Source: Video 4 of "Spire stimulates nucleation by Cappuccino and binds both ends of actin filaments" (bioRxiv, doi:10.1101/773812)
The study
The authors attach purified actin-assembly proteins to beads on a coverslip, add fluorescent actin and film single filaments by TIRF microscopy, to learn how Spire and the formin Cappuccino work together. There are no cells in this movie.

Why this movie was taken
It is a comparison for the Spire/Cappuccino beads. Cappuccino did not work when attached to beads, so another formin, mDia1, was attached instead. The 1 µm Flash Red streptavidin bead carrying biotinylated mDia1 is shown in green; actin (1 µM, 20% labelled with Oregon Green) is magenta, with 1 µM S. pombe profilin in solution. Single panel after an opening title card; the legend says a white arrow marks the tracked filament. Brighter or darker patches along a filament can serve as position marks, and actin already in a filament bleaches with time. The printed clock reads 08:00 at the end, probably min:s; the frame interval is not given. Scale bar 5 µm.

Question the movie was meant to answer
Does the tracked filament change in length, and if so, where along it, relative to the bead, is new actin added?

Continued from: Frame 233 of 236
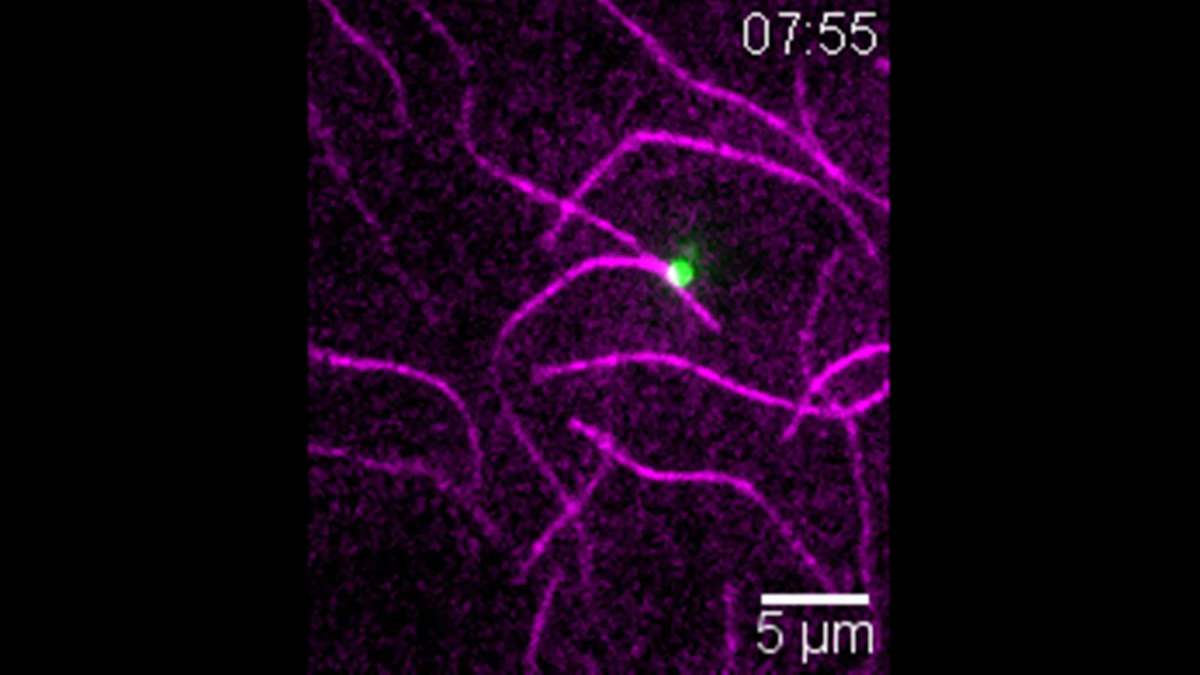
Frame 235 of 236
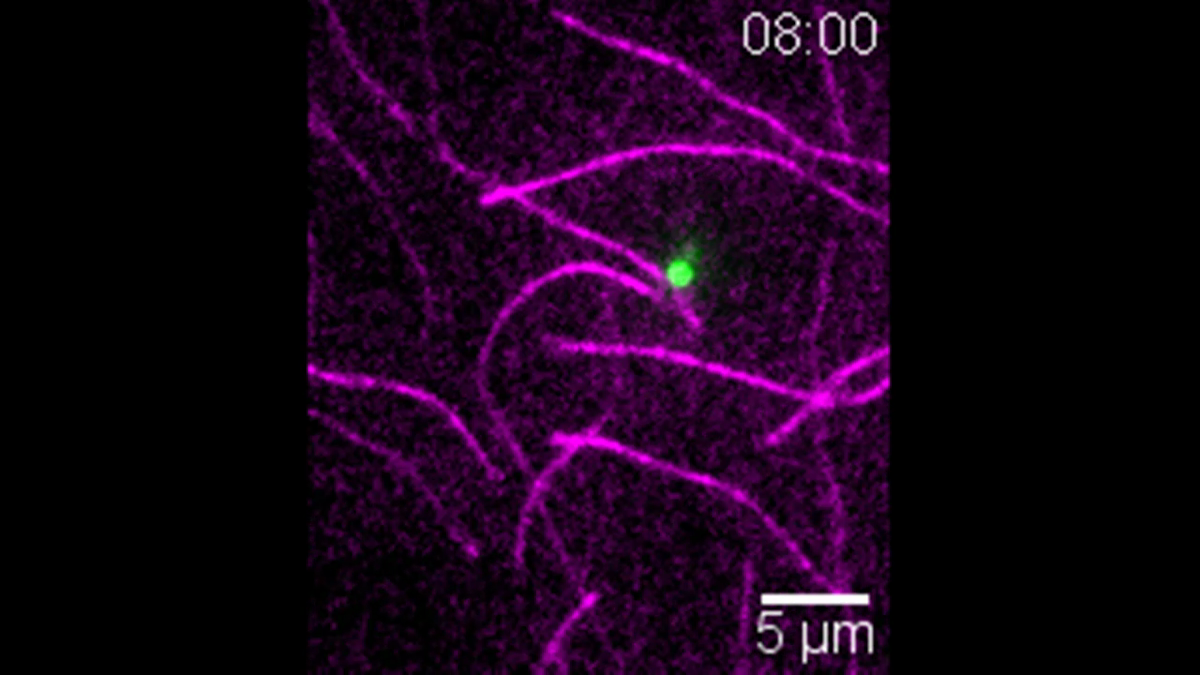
The first filament's hold on the mDia1 bead is uncertain in this last time point. Its visible inner end now stops about 1 µm short of the bead's edge, and most of the actin signal that overlapped the bead at 07:55 is gone. It may have detached, but a short segment could also have risen out of the TIRF layer, and one time point can't separate these. That qualifies my statement that its inner end stays fixed. The filament from above still passes close beside the bead and projects beyond it, so part of the earlier overlap may have been that filament.

I trace 22–24 µm, with the outer tip confused by other filaments. From about 5 µm at 01:20, this averages some 15–17 subunits per second, so the tracked filament clearly elongates, but no faster than the lower filament did. The bright inner stretch still reaches nearly 7 µm from its inner end, with the older, dimmer actin beyond it. That arrangement keeps the record of growth at the bead even though the attachment itself is now in doubt.

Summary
In this purified system, actin assembles from a monomer pool containing profilin, and mDia1 on the bead holds one filament's end while the filament grows. Some actin was already polymerised at 00:00. The tracked filament, marked by the arrow at 00:45–01:30, pivots about an inner end at the bead. It lengthens from about 5 µm at 01:20 to 7.5 µm at 02:45, 16 µm at 05:50, 18–19 µm at 06:40 and 22–23 µm at 07:55. The average is 15–17 subunits per second, about 13 before 04:20 and nearer 18–20 later. Thermal motion, perhaps with flow, bends and swings it throughout. Its hold on the bead is uncertain at 08:00.

A second filament seemed held at 02:30–04:20, but its end then moved away and later only brushed the bead. The lower filament grew at about 20 subunits per second without touching the bead and probably broke around 05:30; its fragment, the faint strand seen later, was never visibly held. Other filaments slid in or dropped into the TIRF layer, mimicking sudden growth.

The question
Yes, the tracked filament lengthens, and the new actin is most likely added at the bead. Its inner end stays there (frames 75–233) while fluorescent marks on it move outward at about the rate of elongation: about 0.035 µm per second at 02:05–04:25 (elongation 0.036) and about 0.06 at 06:15–07:55 (elongation about 0.06). The clearest mark is the border between a bright inner and a dim outer stretch, which moves from about 4 µm at 07:05 to 6–7 µm near the end (frames 213, 223, 233). Bright, less bleached actin next to the bead and the lack of a bright outer tip agree. The lower filament is a useful contrast: while it grew from 9 to 17 µm, its marks stayed nearly fixed relative to its bead-side end, so it grew at the far end. Marks could not be followed reliably before 02:00 or at about 05:00–06:15, where height changes and crossings dominate. That the held end is the barbed end, held by mDia1, is the expected cause rather than something the movie labels.

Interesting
1. The bead-held filament grew no faster than the lower one, and slower early on. Surface attachment may limit mDia1, or the lower filament may carry shed mDia1. Its bead-side end also stayed about 3 µm from the bead for minutes and faded there, so it may have been tethered out of view and is not a certain free control. The rates are fairly secure; the cause is a guess. Compare bare beads, mDia1 lacking FH1, and fluorescent mDia1.

2. Growth of the held filament seems to speed up, from about 13 to 18–20 subunits per second, and its marks speed up too. Salt, profilin or height effects are possible, and crossings make the late lengths less certain. Switching actin colour mid-movie, with filaments kept flat by methylcellulose, would test the rate and the insertion site together.

3. At 08:00 a gap of about 1 µm separates the filament from the bead. mDia1 may have released it, or the segment may have risen; confidence is low. In other work profilin prolongs mDia1's residence and pulling shortens it (PMC5969902), so longer filming under gentle, controlled flow would be informative.

